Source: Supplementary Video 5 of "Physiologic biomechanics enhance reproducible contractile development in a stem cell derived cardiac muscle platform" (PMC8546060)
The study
The authors seed purified human stem cell-derived cardiomyocytes on fibronectin rectangles (308 × 45 µm, 7:1 aspect ratio) printed on soft, elastic 8 kPa PDMS, aiming for about 6–12 cells per rectangle. They call each multicellular strip a two-dimensional cardiac muscle bundle (2DMB) and test how the mechanical environment affects cell organization, contraction and development.

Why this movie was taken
It is part of the basic description of the bundles. One live 2DMB is filmed at 40X. Its cells come from a desmoplakin-GFP reporter iPSC line (Allen Institute AICS-0017 cl.65); green reports desmoplakin, an intercalated disk protein. The same bundle was also filmed with the live F-actin dye SiR-actin to show myofibrils, but that is a separate movie (Supplementary Video 4); actin is not shown here. Single panel, no drug treatment mentioned, 27 frames. Frame interval, scale bar and exact culture day are not given for this movie.

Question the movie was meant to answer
Where is desmoplakin-GFP found within a living muscle bundle, and what does the signal do during the recording?

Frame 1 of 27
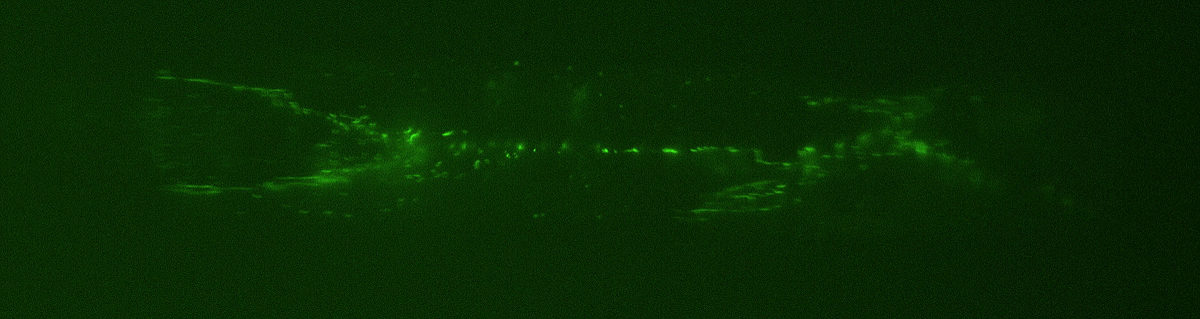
This muscle bundle is a strip of human stem cell-derived cardiomyocytes confined by a fibronectin rectangle on soft, elastic PDMS, so the cells elongate and pull along a common axis. When cardiomyocytes shorten, their junctions must carry force from cell to cell. Desmoplakin does part of this job: inside each desmosome it ties the cadherin-based adhesion complex to desmin intermediate filaments. In this line desmoplakin-GFP should therefore mark desmosomal contacts, leaving myofibrils and most of the cell body dark. The recording asks where those contacts lie in a living bundle and whether they move, deform or remodel.

Here desmoplakin is already gathered into discrete plaques, so the cells have established junctions. Plaques line up in a beaded row along the middle of the bundle, probably where long neighbours lie side by side, and this row forks toward both ends. Set against the companion actin recording of the same bundle, the left fork traces the tapered tip of an end cell, with a dense actin patch near its apex; the haze there may be a thick, out-of-focus contact or unassembled protein. In developing human heart, desmoplakin is first diffuse and lateral and is fully in the intercalated disks only about a year after birth (PMC3986238), so these lengthwise and oblique seams look immature. Plaques near both ends are drawn out along the axis while central ones are compact, so the bundle was probably moving during this exposure; one frame cannot show in which direction.

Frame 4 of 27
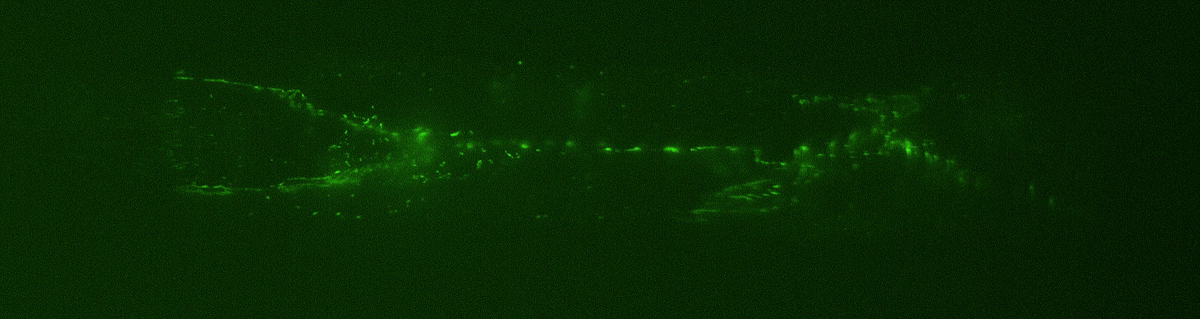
The bundle is contracting: desmoplakin plaques near both ends move inward along the long axis while those in the central row shift much less, so the muscle shortens toward its middle. Most of the travel comes early, and overall length hardly changes over the last step, as at peak shortening. The outermost plaques end roughly 4% closer together than in frame 1, a minimum for this beat because the cells were probably already moving at the start. Sarcomeres presumably generate this pull, with calcium and actin unseen here, against the resistance of the soft PDMS.

The cells do not all peak together. The left third shortens first and is already starting to lengthen by the current frame, while the right half is still tightening, so the two cancel in total length. The central seam and the left fork's apex respond by starting to slide toward the still-shortening right half. The same plaques and seams persist without visible breakage. Plaques that were streaked now resolve into compact dots as they slow, which is not desmosome assembly.

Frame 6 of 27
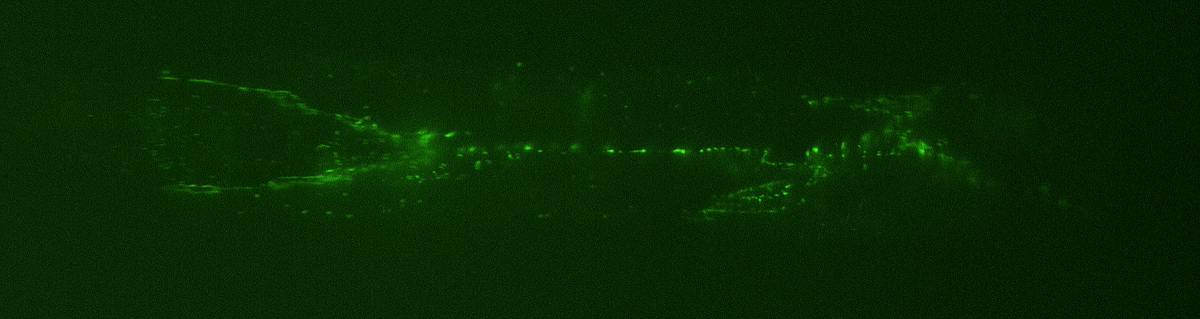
The bundle is now relaxing, but from left to right rather than all at once. The outermost plaques separate by about 3%, regaining most of the shortening measured earlier. The left third has lost nearly all its shortening by frame 5, whereas the right half tightens further until about then and only afterwards lets go. Caught between a slack left and a still-contracted right, the central seam is drawn rightward by about 1% of the bundle's length rather than staying put. Probably calcium clearance and cross-bridge detachment run later on the right, while stretched PDMS and titin pull the left cells back to length; none of these is visible here.

The left fork shows what this costs the junctions. Plaques at its apex lurch rightward by roughly a sarcomere length in one step, while plaques just below them drift slightly the other way, so neighbouring cells slide past each other. The plaques keep their identity through this shear, with no visible breakage. Fine dots sharpen along the right fork as it slows, too fast for desmosome assembly, while the left end remains streaked because it is still moving.

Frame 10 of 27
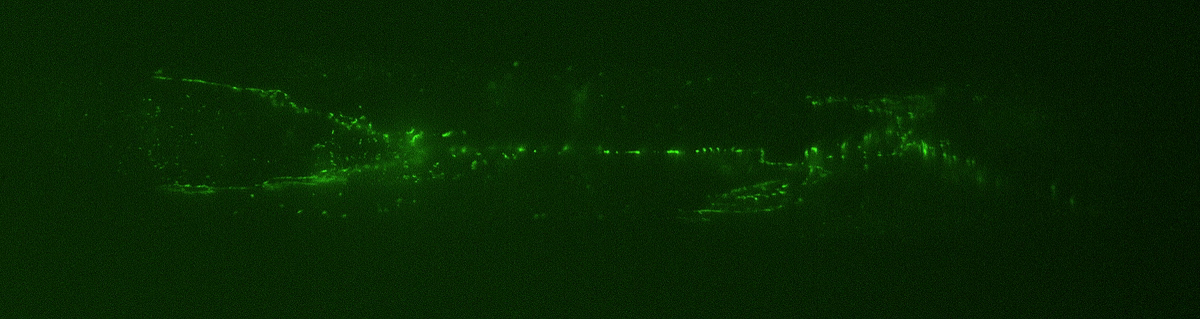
The bundle finishes relaxing and settles into diastolic rest. The outermost desmoplakin plaques spread roughly another 2% apart, nearly all of it early, then hold still through the current frame. Added to the earlier recovery, the bundle ends slightly longer than in frame 1, supporting the idea that frame 1 was already mid-contraction; full shortening is therefore probably nearer 5%. At rest, most cross-bridges have presumably detached, leaving passive tension in the cells and PDMS to set length.

With the cells still, the left-end streaks resolve into dots and small curved plaques, some in rows crossing the bundle between the fork's branches. Those rows may be end-to-end contacts or overlapping membrane. Along the right fork, short crosswise bars step along the oblique seam, perhaps where neighbours' myofibrils insert, though actin is not shown. The same plaques persist, so slowing motion explains this sharpening better than assembly. The left-fork haze also remains, so it is not motion blur.

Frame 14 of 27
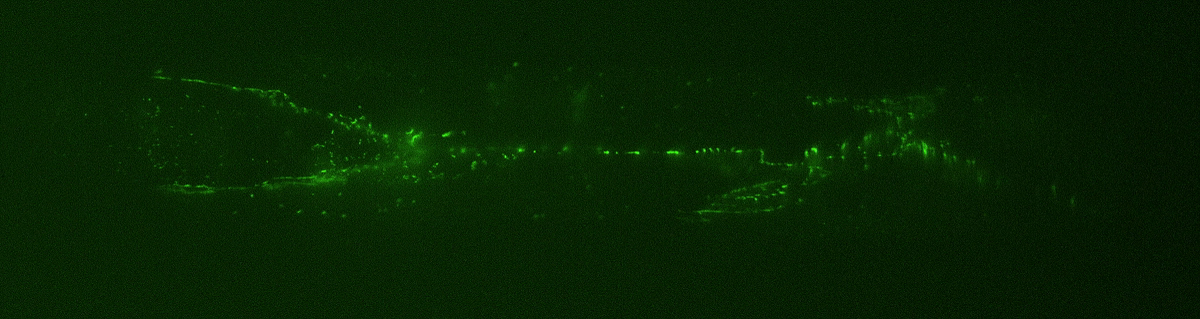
The bundle stays in diastolic rest: the outermost desmoplakin plaques hold their positions at both ends, and the central row and both forks keep their shape, with no new beat or slow creep. The cells have therefore reached a stable resting length, where passive tension in the cells probably balances the attached PDMS. The contraction is a discrete twitch followed by a pause, although its rate cannot be given without the frame interval.

The desmoplakin plaques also keep their number and arrangement, with only flicker in brightness, so no junction visibly assembles or comes apart during the pause. This fits a stable desmosomal anchor, though exchange of molecules within a plaque would be invisible here. In the right part of the central seam, a short run of plaques is closely and evenly spaced. Their interval is within about 15% of the sarcomere length of nearby myofibrils in the companion actin recording of this bundle, so desmosomes may sit in register with the adjoining sarcomeres; whether each plaque lines up with a Z-disc is not shown.

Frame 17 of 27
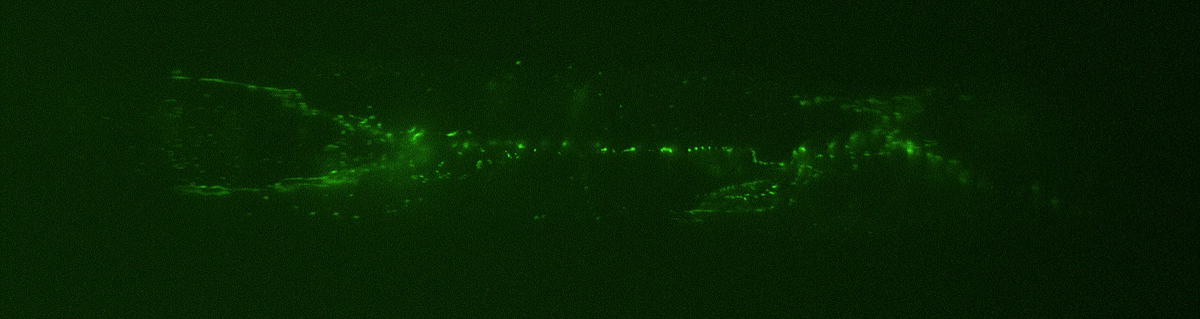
The bundle fires a second beat after its pause. Desmoplakin plaques hold still at first, then both ends start inward within the same single-frame step, so excitation probably crosses the strip within about one frame. Gap junctions probably carry it, though neither voltage nor calcium is shown. The outermost plaques close by about 4%, roughly half in each of the last two steps, approaching the estimated 5% full shortening. They streak axially as motion begins and only partly resharpen, so the cells are slowing but probably not yet at peak.

Inward travel grows with distance from a nearly fixed point just left of mid-bundle, so every region takes part, but not in step. The left third shortens by about 4% in the first step, whereas the right half manages about 1% and lags by roughly one frame. The left fork's apex hardly moves while plaques just below it are carried rightward, so the contact between the end cell and its neighbours is sheared. The crosswise bars on the right fork blur with their own motion. The stepped seam and plaque order persist, so the junctions bear a second load without visible breakage.

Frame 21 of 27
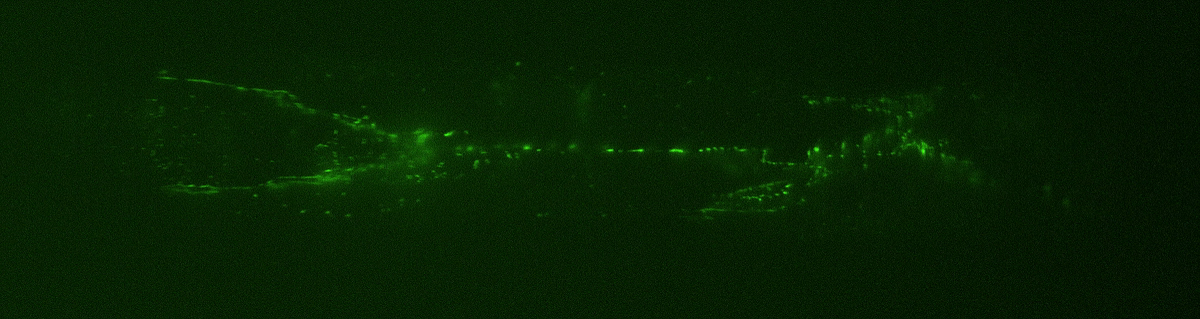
The bundle completes its second contraction and is now well into relaxation. The outermost desmoplakin plaques draw in slightly further by frame 18, confirming full shortening of about 5%. They then separate by nearly 4%, mostly over the last two steps, leaving about 1% still to recover. Release again runs from left to right: the left third is back to its resting length by frame 20, when the right half is near its own peak shortening. The central seam and inner right fork are therefore pulled rightward past their resting places before settling back, much as in the first beat. Regional differences in calcium handling, cross-bridge release or stiffness could cause this, and desmoplakin alone cannot separate them.

The left fork takes the largest local strain. Its apex barely moved during shortening, then swings rightward to about two sarcomere lengths beyond rest around frame 20, while plaques just below it are already returning. Plaques and crosswise bars on the right fork are crisp at peak shortening, smear early in relaxation and sharpen again as motion slows, so their clarity follows speed. Their order persists, so these junctions ride through a second peak load and this shear without visible rearrangement.

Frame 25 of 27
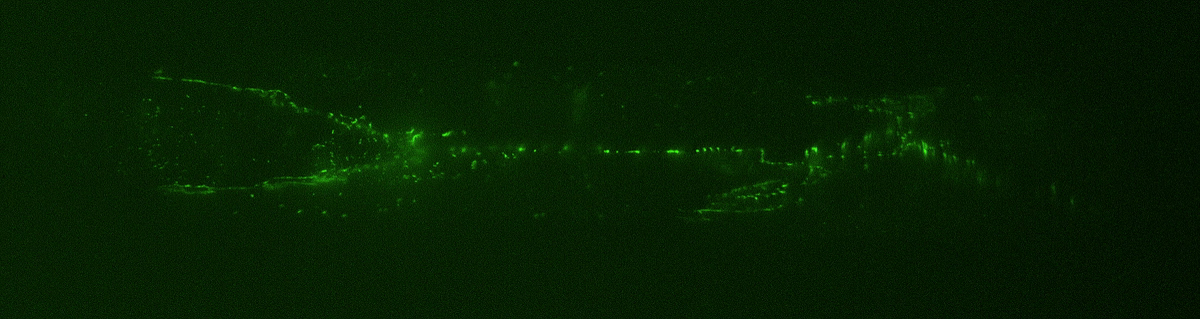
The bundle finishes its second relaxation and returns to diastolic rest. The outermost desmoplakin plaques move apart by only about another 1%, most of it in the first step, then hold from about frame 23. Added to the earlier release, this recovers essentially all of the roughly 5% shortening, so the cells and PDMS recoil elastically with little lasting deformation. Cross-bridge force has presumably fallen until passive tension again sets length.

As the left fork slides outward and stops, its streaks resolve into the same curved plaques and cross-bundle rows of fine dots seen at the previous rest. Out-of-focus plaques in the left part of the central row slide back about twice as far as sharp plaques beside them, and the fork's apex also returns further than the plaques just below it. Cells lying side by side or over one another therefore slip past each other as they settle; the upper layer may move more because the base is held to the PDMS, though depth is not measured. All these plaques end back where they rested before. Over two beats, desmoplakin behaves as a stable anchor carried and sheared by contraction, with no visible assembly or loss.

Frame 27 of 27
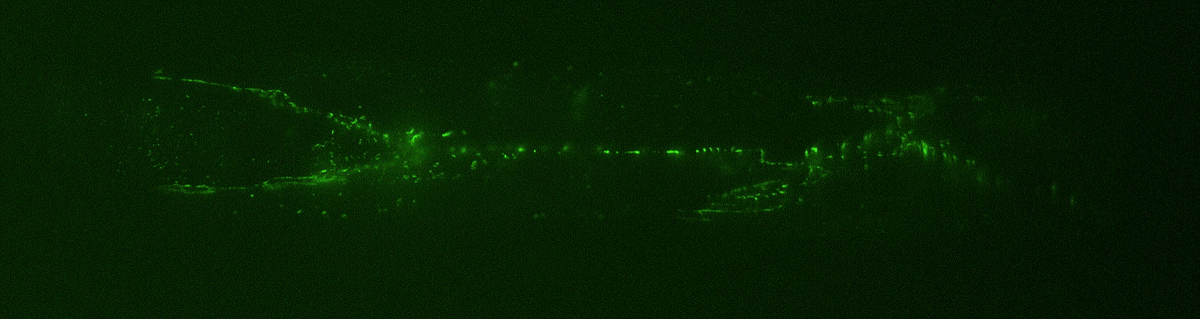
The bundle stays in diastolic rest: the desmoplakin plaques at both ends, along the central row and on the right fork hold position, with only flicker in brightness. No third beat begins before the recording ends. This pause has lasted about five frames, shorter than the roughly seven between the first two beats. Those beats began about 14 to 15 frames apart, so a steady rhythm would bring the next one only near frame 30, and this quiet does not suggest that beating has slowed or stopped. Passive tension in the cells and the attached PDMS probably keeps setting length.

Desmoplakin therefore sits mainly in discrete plaques along lengthwise and oblique seams, with less in crosswise bars and rows. Near the right end of the central seam, the line makes a sharp crosswise step before continuing. In the companion actin recording a strong actin cable runs beside this seam and ends at the step, so the step is probably a small end-to-end contact where myofibrils insert, joining two side-to-side borders. The plaques move with each beat and return in the same order, as expected of load-bearing desmosomes, although force and molecular turnover were not measured.

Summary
The bundle works as one small muscle: cardiomyocytes shorten along the long axis, and desmoplakin plaques at their contacts travel with them. Frame 1 catches the first beat already under way. The ends reach peak shortening of about 5% by frames 3–4 and are back by about frames 8–10. The cells rest through frame 14 and beat again around frame 16, both ends starting within one frame step. Peak shortening, again about 5%, comes at frame 18; the cells relax by about frame 23 and rest through frame 27. The beats are about 14 to 15 frames apart; no frame interval is given, so rate and speed are unknown.

The beat is not uniform. The left third shortens about one frame before the right half and relaxes about two frames before it, so the central seam is pulled rightward past its resting place during relaxation and neighbouring plaques are sheared. Sarcomeres presumably generate the pull, while passive tension in the cells and soft PDMS restores length. Desmosomes in general couple desmin filaments between neighbours, so these plaques probably help carry the load. Streaks that come and go follow tissue speed and are motion blur, not assembly.

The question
Desmoplakin-GFP sits in discrete plaques along a central lengthwise seam that forks toward both ends, with oblique seams and fewer crosswise bars and rows. This is clearest at rest, in frames 14 and 27. During the recording the plaques move inward with contraction (frames 1–4 and 16–18) and outward with relaxation (frames 6 and 21), returning to the same resting places. Their brightness above background is nearly the same at both rests, and no junction visibly forms, breaks or rearranges.

The movie answers clearly where the bright plaques are and that they ride the beat. Alone it answers only partly whether they are intercalated disks. The companion actin recording of the same bundle supports cell-cell contacts: the left fork traces the tapered tip of an end cell, with dense actin near its apex, and an actin cable ends at the crosswise step of the central seam. Membrane, molecular turnover and force are not shown.

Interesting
1. The brightest junctions run lengthwise, whereas in human heart desmoplakin moves from lateral borders to cell ends by about a year after birth (PMC3986238). This could mean immature polarity, or simply that long neighbours share long sides. The layout is clear; its cause is uncertain. Membrane labelling, N-cadherin and connexin-43 staining, and imaging the same bundle over weeks would test it.

2. Plaques in the right central seam are evenly spaced, at an interval within about 15% of the sarcomere length of nearby myofibrils in the companion actin recording. Desmosomes might align with neighbouring sarcomeres. Confidence is moderate for the spacing and low for the alignment, because the two recordings were not simultaneous and the run is short. Simultaneous imaging with alpha-actinin could test register, and blebbistatin could test whether contraction maintains it.

3. The left third leads the right half in shortening and relaxation in both beats, and relaxation shows the same order in both beats of the separate actin recording, so the pattern is convincing for this bundle. Calcium handling, cross-bridge release, local stiffness or cell maturity could differ, and conduction delay is not excluded without a frame interval. Faster imaging of voltage and calcium with traction-force mapping could separate these causes.

4. The left fork's apex barely moves during shortening, then swings about two sarcomere lengths past rest as the left side relaxes, while plaques just below it are already returning. Junctions there carry shear as well as axial pull. In neonatal mouse cardiomyocytes, actomyosin force changes desmoplakin's conformation in a way that depends on myofibril orientation (PMC12514153), so a desmoplakin tension sensor could ask whether this apex is loaded differently from the lengthwise seam.

